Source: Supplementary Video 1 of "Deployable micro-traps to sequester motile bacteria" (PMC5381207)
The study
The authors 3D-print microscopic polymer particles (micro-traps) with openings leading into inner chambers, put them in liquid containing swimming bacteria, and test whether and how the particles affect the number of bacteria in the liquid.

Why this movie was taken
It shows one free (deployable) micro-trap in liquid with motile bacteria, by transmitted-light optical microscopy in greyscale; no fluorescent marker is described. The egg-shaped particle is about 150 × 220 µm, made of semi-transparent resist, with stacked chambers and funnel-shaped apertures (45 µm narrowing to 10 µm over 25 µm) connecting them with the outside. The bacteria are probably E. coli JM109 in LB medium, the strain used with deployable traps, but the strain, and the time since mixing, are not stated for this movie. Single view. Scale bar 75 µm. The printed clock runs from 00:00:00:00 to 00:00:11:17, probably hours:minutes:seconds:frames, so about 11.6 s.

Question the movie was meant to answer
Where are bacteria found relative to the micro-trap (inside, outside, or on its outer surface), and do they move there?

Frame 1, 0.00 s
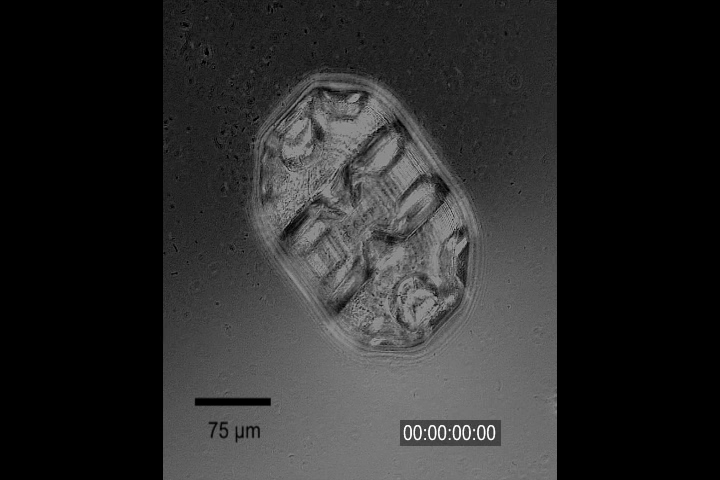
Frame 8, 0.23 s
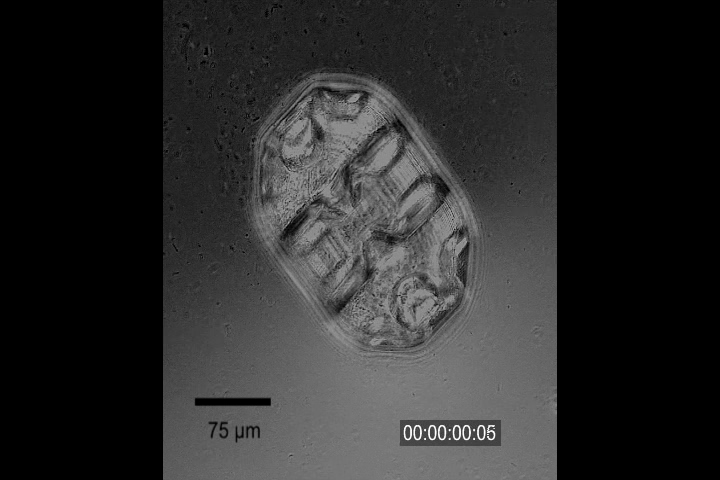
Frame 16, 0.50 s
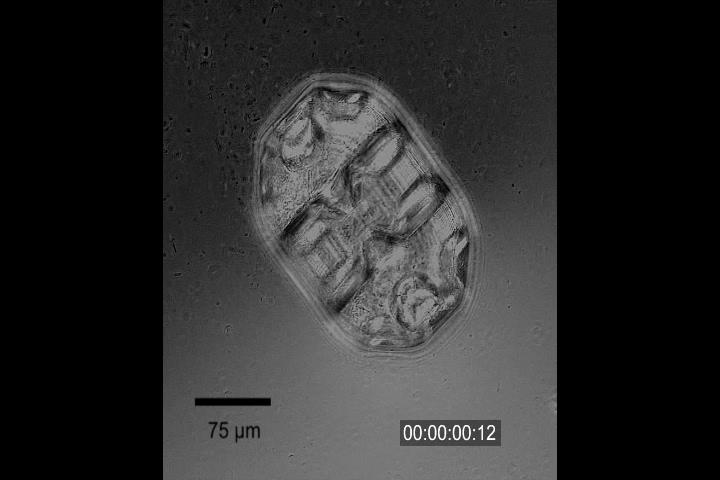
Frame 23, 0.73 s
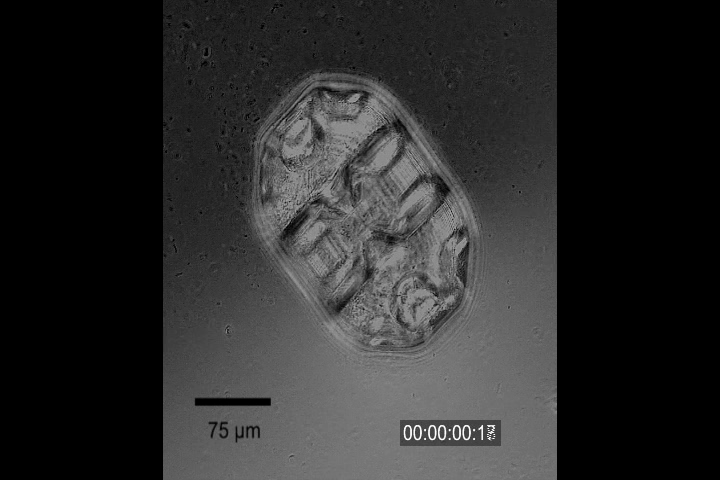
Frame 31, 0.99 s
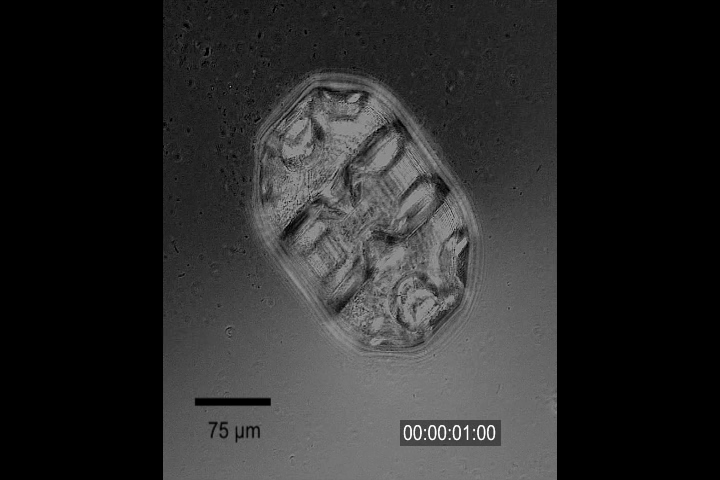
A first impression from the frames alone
Ten-second, roughly 310 µm swim with no visible tumble. Earlier tracking gave a nearly constant 28–34 µm/s and a gently curved path for about 10 s. The other runs followed also showed no clear reorientation, but most were too short to be informative. From established knowledge, wild-type E. coli in uniform medium tumbles about once per second on average, with large differences between individuals. A ten-second run is therefore unusual for an average cell. Inference: the cell may be tumble-suppressed, because of cell-to-cell variation, proximity to a surface, its genotype, or a sensed gradient. It may also be a different species, since the strain is not stated. A smooth swimmer should meet a funnel trap differently from a tumbling one: long straight approaches, few corrections into an aperture, and long wall-following once inside. Small-angle tumbles or tumbles along the viewing axis could be missed.

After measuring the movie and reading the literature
One bacterium swims ten seconds nearly dead straight
One bacterium out of 38 fast tracks swam almost straight at about 27 µm/s for more than ten seconds without a visible tumble; this is real and unusual for a typical E. coli cell, but the strain is unstated, the cause is untested, and rarely tumbling cells are already well known.

What cannot be tested comes first: there is one flat movie, no depth, no stated strain and no trap-free control. The cause of this run, and any effect on trapping, are therefore untested.

What is seen concerns one cell, the longest of 38 fast tracks. It enters at the top of the view in the first frame and swims past the trap's left side until it leaves at the left edge. A kymograph shows one unbroken line, and an unguided linker recovered the run as one 10.3 s track. It passes an out-of-focus ring and another cell; course and speed match on both sides.

The first reader's distances need correcting. The file has non-square pixels; judged by the trap's own right angles, the speed is about 27 µm/s and the path about 276 µm, not 31 and 310.

The largest bend is 13-16°, with no pause. Artificial turns of 45° or 68° added to this track were always caught, 30° mostly, 20° seldom. Ordinary in-plane tumbles are excluded; small ones are not.

How odd is it? I simulated tumbling cells and allowed for picking the best of 38. Normal tumbling with normal rotational wobble never gave such a path. Removing tumbles alone was not enough (0.6%). Low wobble with a tumble every five seconds gave 71%, and every two seconds 9%. So the cell probably tumbled rarely and also wobbled little. The second part has no proven cause: its image is large, but other swimmers match it in length or width.

A wall is an unlikely reason. The cell stays at least 39 µm from the trap's visible edge, beyond the 20 µm reach published for wall effects, though the coverslip's distance is unknown.

Is it only this cell? Perhaps not. Of 17 fast tracks lasting 1.4 s or more, 13 show no turn above 40°. Close viewing shows three of the other four are linker errors and one is unresolved. But a tumbling or diving cell ends its track, so this sample favours smooth swimmers, and I claim no population rate.

The paper reports no measured tracks in the text and figures opened; its supplementary document was not available. Its model uses 15 µm/s and 0.4 per second, and no simulated path at 0.4 was this straight. One cell outside a model's average is not a contradiction. Differences in tumbling between sister cells are well documented (PMC5012591). What remains new is one more example, seen beside a trap that it never touches.

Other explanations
1. All swimmers here tumble rarely (strain, species or growth state): about 30%. For: 13 of 17 fast tracks of 1.4 s or longer (57 s pooled) show no turn above 40°. Of the four with 63-144°, frame-by-frame views show three (11, 13, 17) start on empty background before a swimmer passes, so those turns are false; one (7) is either two crossing cells or a reversal, unresolved. Against: this cannot be concluded, since a tumble or a dive out of focus ends a track, biasing survivors to smooth, and the rate of track-ending tumbles was not measured. Slow movers bend visibly.
2. Ordinary or moderate tumbling with small or depth-directed turns missed, plus selection: about 15%. For: turns under 25° are missed. Against: projected speed stayed 24-32 µm/s; 0.5 tumbles/s reaches only 9% even with low wobble and selection among 38.
3. Suppression by a surface: about 7%. For: published run time 1.94 s near a wall against 0.93 s in bulk. Against: at least 39 µm from the visible trap edge, and the published effect extends 20 µm; no steady circling as expected close to glass (established knowledge). Coverslip distance is unknown.
4. Sensed gradient: untested; tracks run in many directions.
5. Artefact (joined cells, flow): under 3%.
Rivals 1, 3 and 4 are causes of rare tumbling; 2 and 5 deny it.

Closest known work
Nearest: PMC5012591 (opened by passages): about 6,000 tracks of isogenic E. coli; mean tumble bias 0.24, s.d. 0.093, mean speed 33 µm/s, diffusion coefficient varying over more than tenfold between cells. Same: individuality of tumbling, similar speed, isotropic liquid. Differs: known strain, many cells, no trap. Left as new: only that one such run is seen beside a deployable trap.
PMC5435708 (opened by passages): longer E. coli swim straighter. Differs: drug-elongated and not faster; size here is unproven.
PMC5082759 (opened by passages): bulk and near-wall run times, wall effect to 20 µm.
PMC4659942 (opened by passages): 3D tracks of 2,551 E. coli; tumble frequencies near 1 per second.
PMC6426603 (abstract in search only): swarm-derived E. coli have extended runs and higher speed.
Searches found no report of run lengths around a deployable funnel trap; the search covers titles and abstracts only.

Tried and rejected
A nearest-spot tracker and a minimum-cost path search jumped to slow dark cells; discarded against the kymograph. A first drift estimate was biased by rounding; redone in a check. The first simulation ignored selection and used 600 paths; redone in a check. My earlier idea that a large body explains the straightness was dropped, because the size comparison did not single this cell out. A population tumble rate was not computed, because track endings are biased. The slow mover at (172,275) gave 47-65°, but noise inflates its angle, so it is no firm positive control; injected turns served instead.

